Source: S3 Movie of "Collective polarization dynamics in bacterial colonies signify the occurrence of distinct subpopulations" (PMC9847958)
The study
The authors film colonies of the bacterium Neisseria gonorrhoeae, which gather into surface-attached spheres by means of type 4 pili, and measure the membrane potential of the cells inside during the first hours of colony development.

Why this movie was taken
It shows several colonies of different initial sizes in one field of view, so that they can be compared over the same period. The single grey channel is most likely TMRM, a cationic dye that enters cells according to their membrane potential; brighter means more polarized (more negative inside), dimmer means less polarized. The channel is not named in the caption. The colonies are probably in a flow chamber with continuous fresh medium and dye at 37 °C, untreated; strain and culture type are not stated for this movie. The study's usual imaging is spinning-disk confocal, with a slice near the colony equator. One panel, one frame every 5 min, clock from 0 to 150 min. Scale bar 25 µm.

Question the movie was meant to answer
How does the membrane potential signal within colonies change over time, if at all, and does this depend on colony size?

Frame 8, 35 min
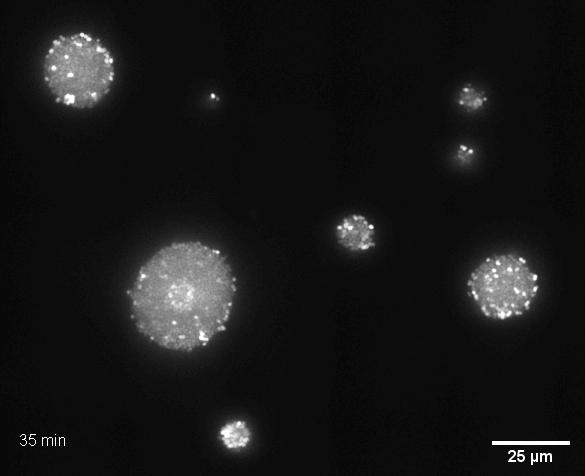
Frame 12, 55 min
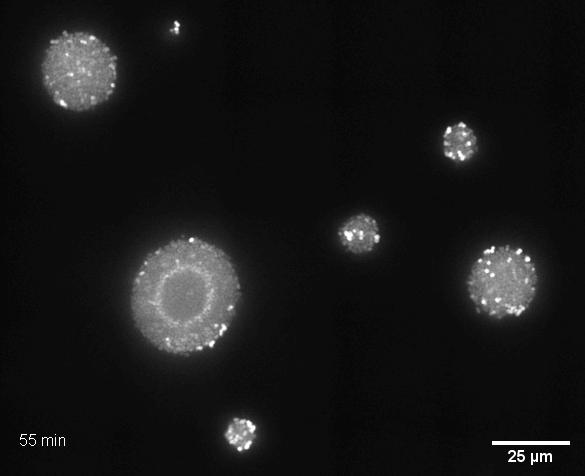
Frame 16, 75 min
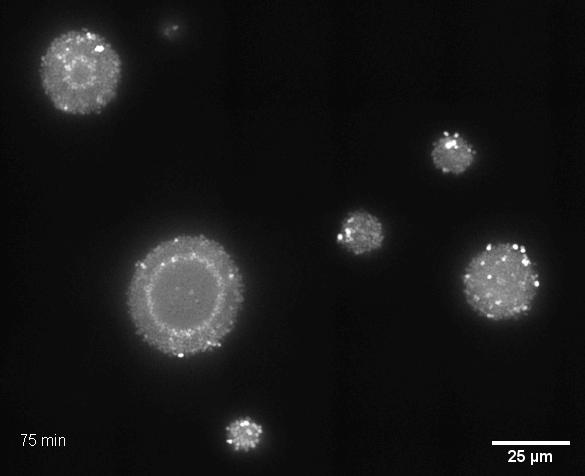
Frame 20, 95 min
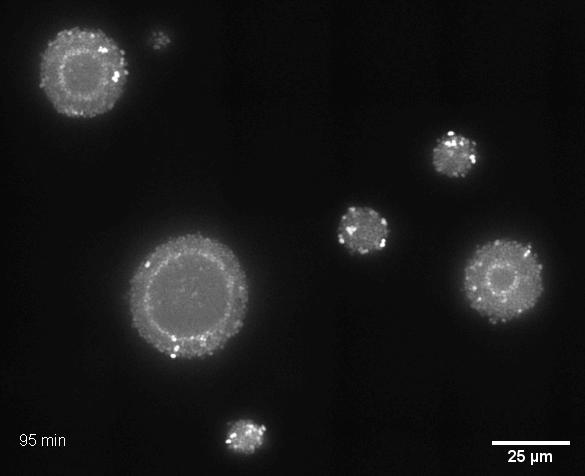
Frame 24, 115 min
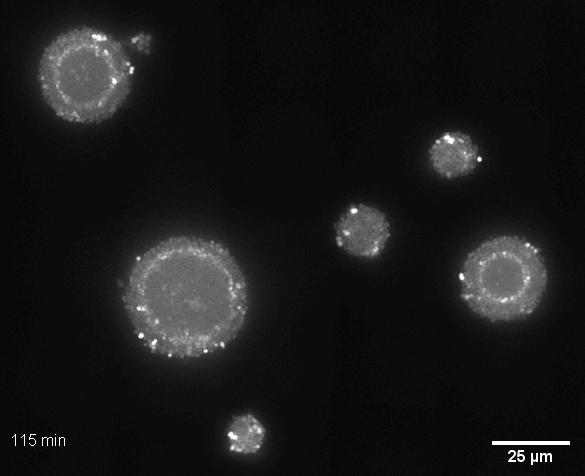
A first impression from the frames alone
Size needed to start the central hyperpolarization falls steadily, roughly halving over the movie. Frames: central cells first brighten at about 33 µm (30 min), 26 µm (65 min), 25 µm (80 min), 18 µm (120-125 min) and 17 µm (140-145 min). The largest colony showed nothing at 30 µm at 0 min. A fixed critical size therefore fails. Inference: a variable shared by the whole field drifts, such as consumption per cell rising, supply falling, or cells adapting after transfer to the chamber. Larger colonies may also simply reach a changing threshold first.

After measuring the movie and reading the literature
Colonies that respond later do so smaller
In one field of gonococcal colonies, all four that formed a central ring of stronger membrane potential did so at a smaller size the later they did it (from about 33 µm wide at 30 min to about 18 µm at 2 h), which fits a worsening oxygen supply, although oxygen was not measured.

First, what could not be tested: oxygen, flow, dye and light effects, and repetition. What follows is seen in one field; its cause is inferred.

Gonococcal colonies respire, and their centres receive oxygen by diffusion. The source paper shows that central cells of large enough colonies hyperpolarize briefly, forming a shell that moves outward. The first reader noticed that "large enough" seems to shrink.

It does here. Of six colonies, four form a clear ring, starting at about 30, 62, 77 and 122 min at 33.5, 25.4, 24.5 and 17.6 µm. The middle two are not resolvably different. A fifth has only a faint patch at the end (17.2 µm); the sixth has none at 14.2 µm. The cleanest evidence needs no fit: at time zero three of three larger colonies already exceeded 17.6 µm, yet stayed without a ring for 30-75 min. The slope of onset time on size is unchanged by dropping any one colony.

Two measurements weaken the claim. The largest colony has a soft edge and slow apparent growth, so it is probably cut off its equator; correcting for this makes the fall 1.7-1.8-fold, not two-fold. And the fourth colony has an earlier central brightening, which I exclude because it is a few cells without a ring.

Under the paper's model a constant supply gives a fixed critical size (inference from Methods). The fall needs either roughly 3.5-fold higher uptake per cell or, more cheaply, bulk oxygen falling by about 8% of saturation. Shading by colonies in view is too small. Using colony A to predict the others works only in a formula without outside resistance, so a shared drift is not established. Falling dye signal leaves light and dye effects open.

The paper holds this in part: larger colonies go first, and delay falls with cell density, read as depletion. It speaks of a critical size and never plots size at onset. Converting its static-culture points, read by eye, gives the same decline and smaller sizes at higher density. Against a universal rule, under stated flow a roughly 26 µm colony shows no ring at 180 min while another starts near 20 µm.

So a fixed critical size fails in this field. The likely reading is ordinary: critical size depends on surrounding supply, as in tumour spheroids and consistent with oxygen-drop hyperpolarization elsewhere. It would become interesting only if repeated at verified constant oxygen.

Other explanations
1. Cells change: uptake per cell rises after transfer (about 17%). FOR: works under constant supply. AGAINST: needs a 3.5-3.7-fold rise (less if A's size is corrected), while no growth acceleration is evident; the density effect in Fig v favours supply. Not excluded.
2. Trigger sensitivity, light or dye load drifts (about 12%). FOR: median signal falls from 151-172 to 72-80 in A-C. AGAINST: converted static data show the same direction, but they were also imaged with TMRM, so this is no real control. Not excluded.
3. Off-equator slice (about 6% as whole cause; probable contributor). FOR: A has the softest edge (3.2-4.5 µm, against 2.2-3.5 in B/C and 1.6-1.9 in D) and slowest growth (0.24% per min). Modelled lag for A is 27-123 min for slice heights 14-8 µm. AGAINST: because widening is only about 0.3% per min, the corrected fall is still 1.7-1.8-fold, and B/C against D survives.
4. Neighbour shading (about 2% as whole cause): 1.5-1.8% of saturation at D and E; right sign, too small.
5. Colony-to-colony differences that happen to track size (about 3%): cannot be removed with 4 colonies.
6. Fixed size plus fixed lag: rejected by inference; A was larger and grew no faster.

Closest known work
NEAREST: PMC9847958 (opened; source). Same: the phenomenon, oxygen trigger, larger first, delay falling with density. Left as new: size at onset falls in one field, so 'critical size' is not a constant; this is a re-reading of data the paper mostly plots.
PMC13692229 (passages opened): bacteria hyperpolarize on oxygen drop through an uptake threshold set by ambient oxygen and cell density; mainly Bacillus subtilis; no onset size.
PMC9876349 (passages opened): tumour spheroids in low oxygen form a necrotic core earlier and are smaller; same physics, other system.
PMC7892969 (passages opened): critical size for hypoxia in stem-cell spheroids depends on culture platform.
PMC3899881: seen in search only. Welker 2021 growth paper: not found, not read.

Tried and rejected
Central-excess alone as onset: false early hit in D. Shell depth below the edge as a common quantity: 6.4, 8.1, 9.7 µm in A, B, C at 85 min, no collapse. Uptake everywhere: poor collapse (0.076 or more; low-uptake core 0.035-0.048 at outside resistance 0-0.2, rising to 0.096 at higher resistance). Colony A as predictor of all others: depends on the assumed outside resistance. Neighbour shading: too small. Full halving: reduced to 1.7-1.8-fold when slice height is corrected.

